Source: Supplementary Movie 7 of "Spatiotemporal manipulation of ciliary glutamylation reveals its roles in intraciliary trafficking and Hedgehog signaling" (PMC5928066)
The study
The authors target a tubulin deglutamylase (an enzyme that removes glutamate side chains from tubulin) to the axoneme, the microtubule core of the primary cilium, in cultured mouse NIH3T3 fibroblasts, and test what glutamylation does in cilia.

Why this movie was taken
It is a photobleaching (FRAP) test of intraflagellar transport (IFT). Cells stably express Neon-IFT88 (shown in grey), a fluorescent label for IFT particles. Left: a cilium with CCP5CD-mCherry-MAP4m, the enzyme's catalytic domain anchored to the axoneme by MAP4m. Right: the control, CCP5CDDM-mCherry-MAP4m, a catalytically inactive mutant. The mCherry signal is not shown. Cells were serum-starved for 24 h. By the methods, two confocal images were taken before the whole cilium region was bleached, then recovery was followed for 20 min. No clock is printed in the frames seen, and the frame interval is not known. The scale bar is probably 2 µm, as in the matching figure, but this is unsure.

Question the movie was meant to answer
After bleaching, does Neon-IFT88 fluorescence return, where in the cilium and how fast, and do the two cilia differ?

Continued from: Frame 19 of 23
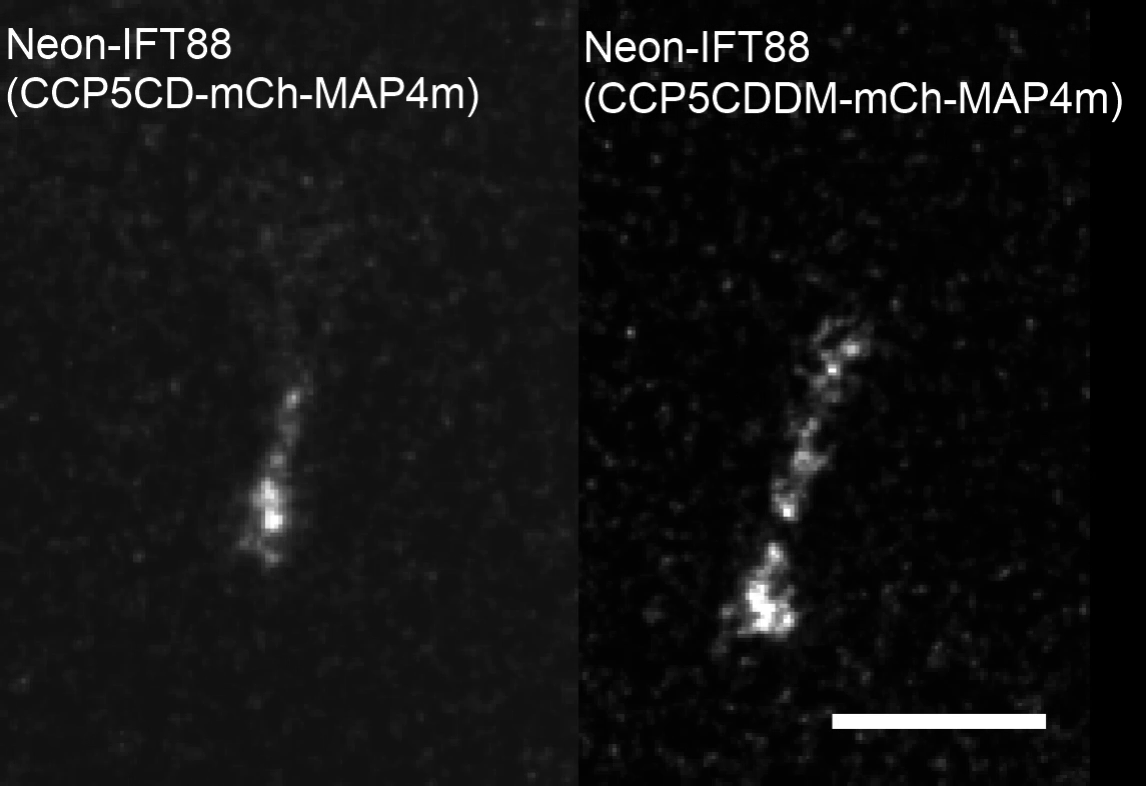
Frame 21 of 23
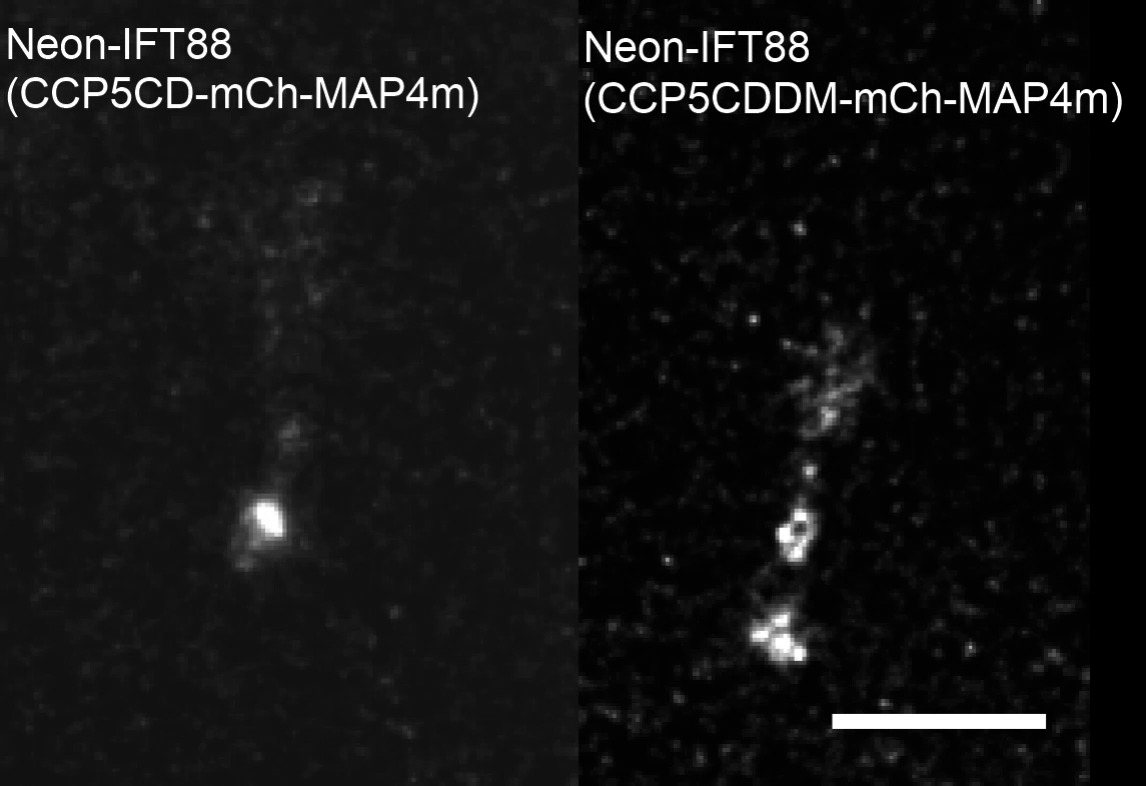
The enzyme-treated cilium has not held its advance: IFT88 is concentrated again in a compact, brighter basal pool, while the proximal trail shortens to a faint patch just beyond it. My last note read that extension as farther filling, but it now looks like fluctuation. A faint, patchy distal haze is somewhat clearer, so a little IFT88 probably reaches that far. Supply to the base is therefore not what limits this shaft; few trains entering or progressing still fits, although tilt could also shift signal toward the base.

The control keeps far more IFT88 beyond its base but redistributes it. The mid-shaft empties while distal signal broadens, then a dense proximal cluster forms where there had been only a faint trail, and the distal pool becomes more diffuse. Newly entered trains could be bunching there, or returning ones pausing; the images cannot separate these. The gap above the base briefly filled, so it did not persist as I said and is weak evidence for a transition zone.

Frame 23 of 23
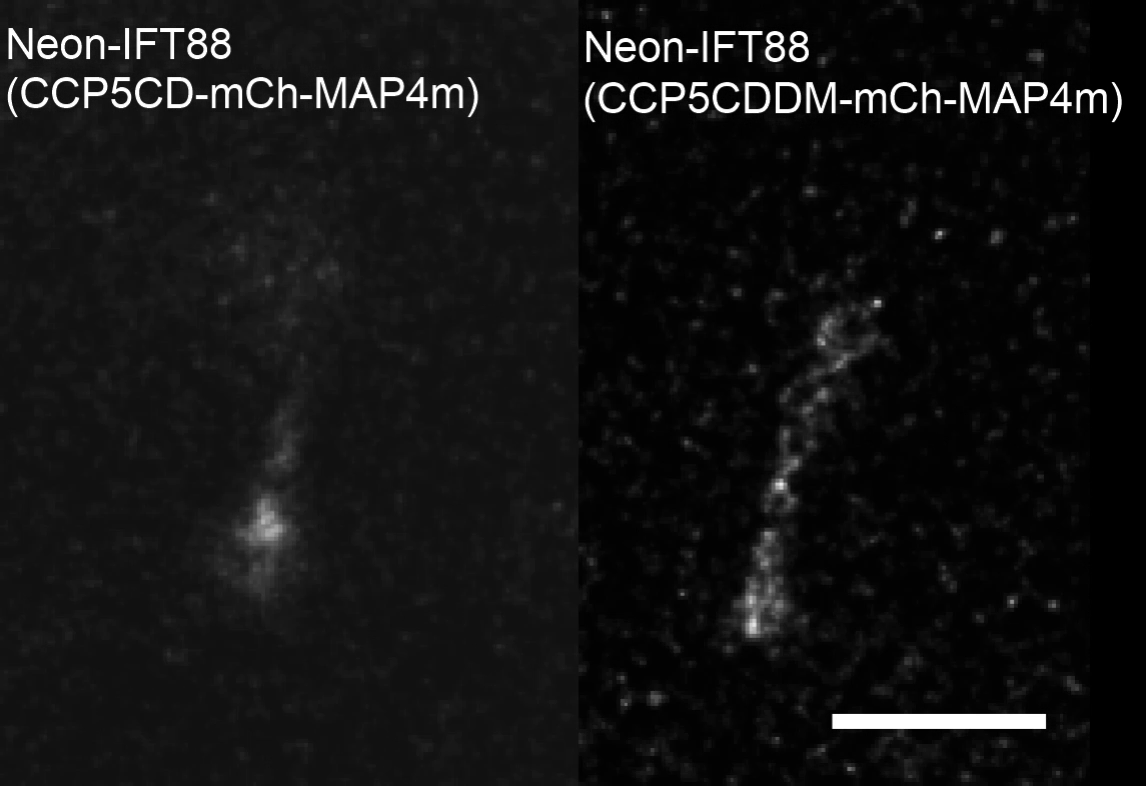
The control cilium ends with IFT88 spread along its whole axoneme: the dense proximal cluster disperses, the basal pool dims, and a thin, nearly continuous signal now links base to distal region. That cluster was therefore transient, as expected if particles keep moving, although the overall dimming could also reflect focus or imaging bleaching.

In the enzyme-treated cilium, the basal pool weakens and loosens while the proximal trail extends again. The trail comes and goes, but the broad distal haze is now at its strongest since the bleached residue faded, roughly 40% of its pre-bleach level, so new IFT88 probably has reached the far end.

Over the movie, IFT88 returned to both bases. The control shaft refilled early, while the enzyme-treated shaft lagged even relative to its own dim start and then largely closed that relative gap; relative to its base it remains the emptier. Supply to the base thus survives deglutamylation, while train entry or tipward progress is probably slowed. Kinesin-2 is known to run faster and further on glutamylated tubulin (PMC13137484), which fits. One cilium each, with changing tilt and no clock, gives no transport speed.

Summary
Each fibroblast's cilium is supplied with IFT88 through its base: particles arrive from the cytoplasm, gather near the basal body and enter the axoneme, where kinesin-2 and dynein-2 are known to carry them out and back. No clock is printed; if the 20 min of recovery spans the frames after the bleach, they are roughly a minute apart, which is a guess.

Frames 1-2 show the loaded steady state, with IFT88 already sparser along the active-enzyme shaft: about a third of its base per length, against about half to 60% in the control. By frame 3 the bleach has darkened base and shaft in both, though about half of the enzyme-treated distal haze survives. By frame 5 unbleached IFT88 has returned to both bases, to just under half of the starting signal. The control base then fluctuates around that plateau, while its shaft refills from the proximal part (frame 7) to the distal region (frame 8) and its puncta keep redistributing. The enzyme-treated base goes on gaining until about frame 20, while its distal residue drains to a minimum near frame 15. A proximal trail comes and goes, reaching farthest at frames 18-19, and the distal haze returns from frame 17 to about 40% of its pre-bleach level at frames 22-23.

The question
The movie answers this partly. Neon-IFT88 returns in both cilia, first at the base (frames 4-5), and base recovery is similar: about half of the starting signal over frames 9-17. The shafts differ. Measured against its own pre-bleach signal, the control shaft averages about 45% over frames 9-17 and the enzyme-treated shaft about 26%, part of it residue that escaped the bleach. So the lag is not only a matter of its dimmer start. By frames 20-23 the two are close (about 34% and 38%), partly because the control dims, so the difference looks more like delay than exclusion; relative to its base, the enzyme-treated shaft stays emptier. This is consistent with reduced IFT entry or tipward progress after deglutamylation. The movie gives order, not rate. With one cilium each, unequal displays, saturated pre-bleach bases and a changing tilt that shortens the enzyme-treated cilium mid-movie, it cannot establish slower transport or separate entry from motor speed.

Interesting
1. Neither basal pool regains its pre-bleach brightness: the best frames reach about two thirds (enzyme, frame 20) and 60% (control, frames 14-19), and these are upper limits because the pre-bleach bases are saturated. In kidney-cell cilia bleached with their base, IFT88 recovered to 60-95% within about 17 s (PMC5451262). Part of the pool may exchange slowly here, or the bleach and later imaging may have depleted the labelled supply. Confidence is moderate for the incomplete return, low on cause. Bleaching only the base, with an unbleached neighbouring cilium as control, would test this.

2. The distal haze in the enzyme-treated cilium is two to three times as wide as its shaft before bleaching, and broad again at frames 22-23. In Supplementary Movie 6 a cilium imaged 30 min after enzyme recruitment also ends in a broad, faint, rim-like distal patch, whereas the image before recruitment shows a compact bright tip. IFT88 might occupy a swollen or curled tip or sit off the axoneme, or the tip may lie out of focus. Confidence is low to moderate that the shape is real, low on cause. Membrane and axoneme markers imaged in three dimensions would distinguish these.

3. The enzyme-treated base keeps gaining IFT88 from frame 5 to about frame 20 while the control base levels off by frame 6. Trains may be queuing because departure is slower than arrival, or a more upright cilium may overlay shaft signal on the base. Confidence is moderate that the base gains, low on cause. Fast imaging with kymographs would measure entry frequency, speed and pauses, with tilt tracked separately.

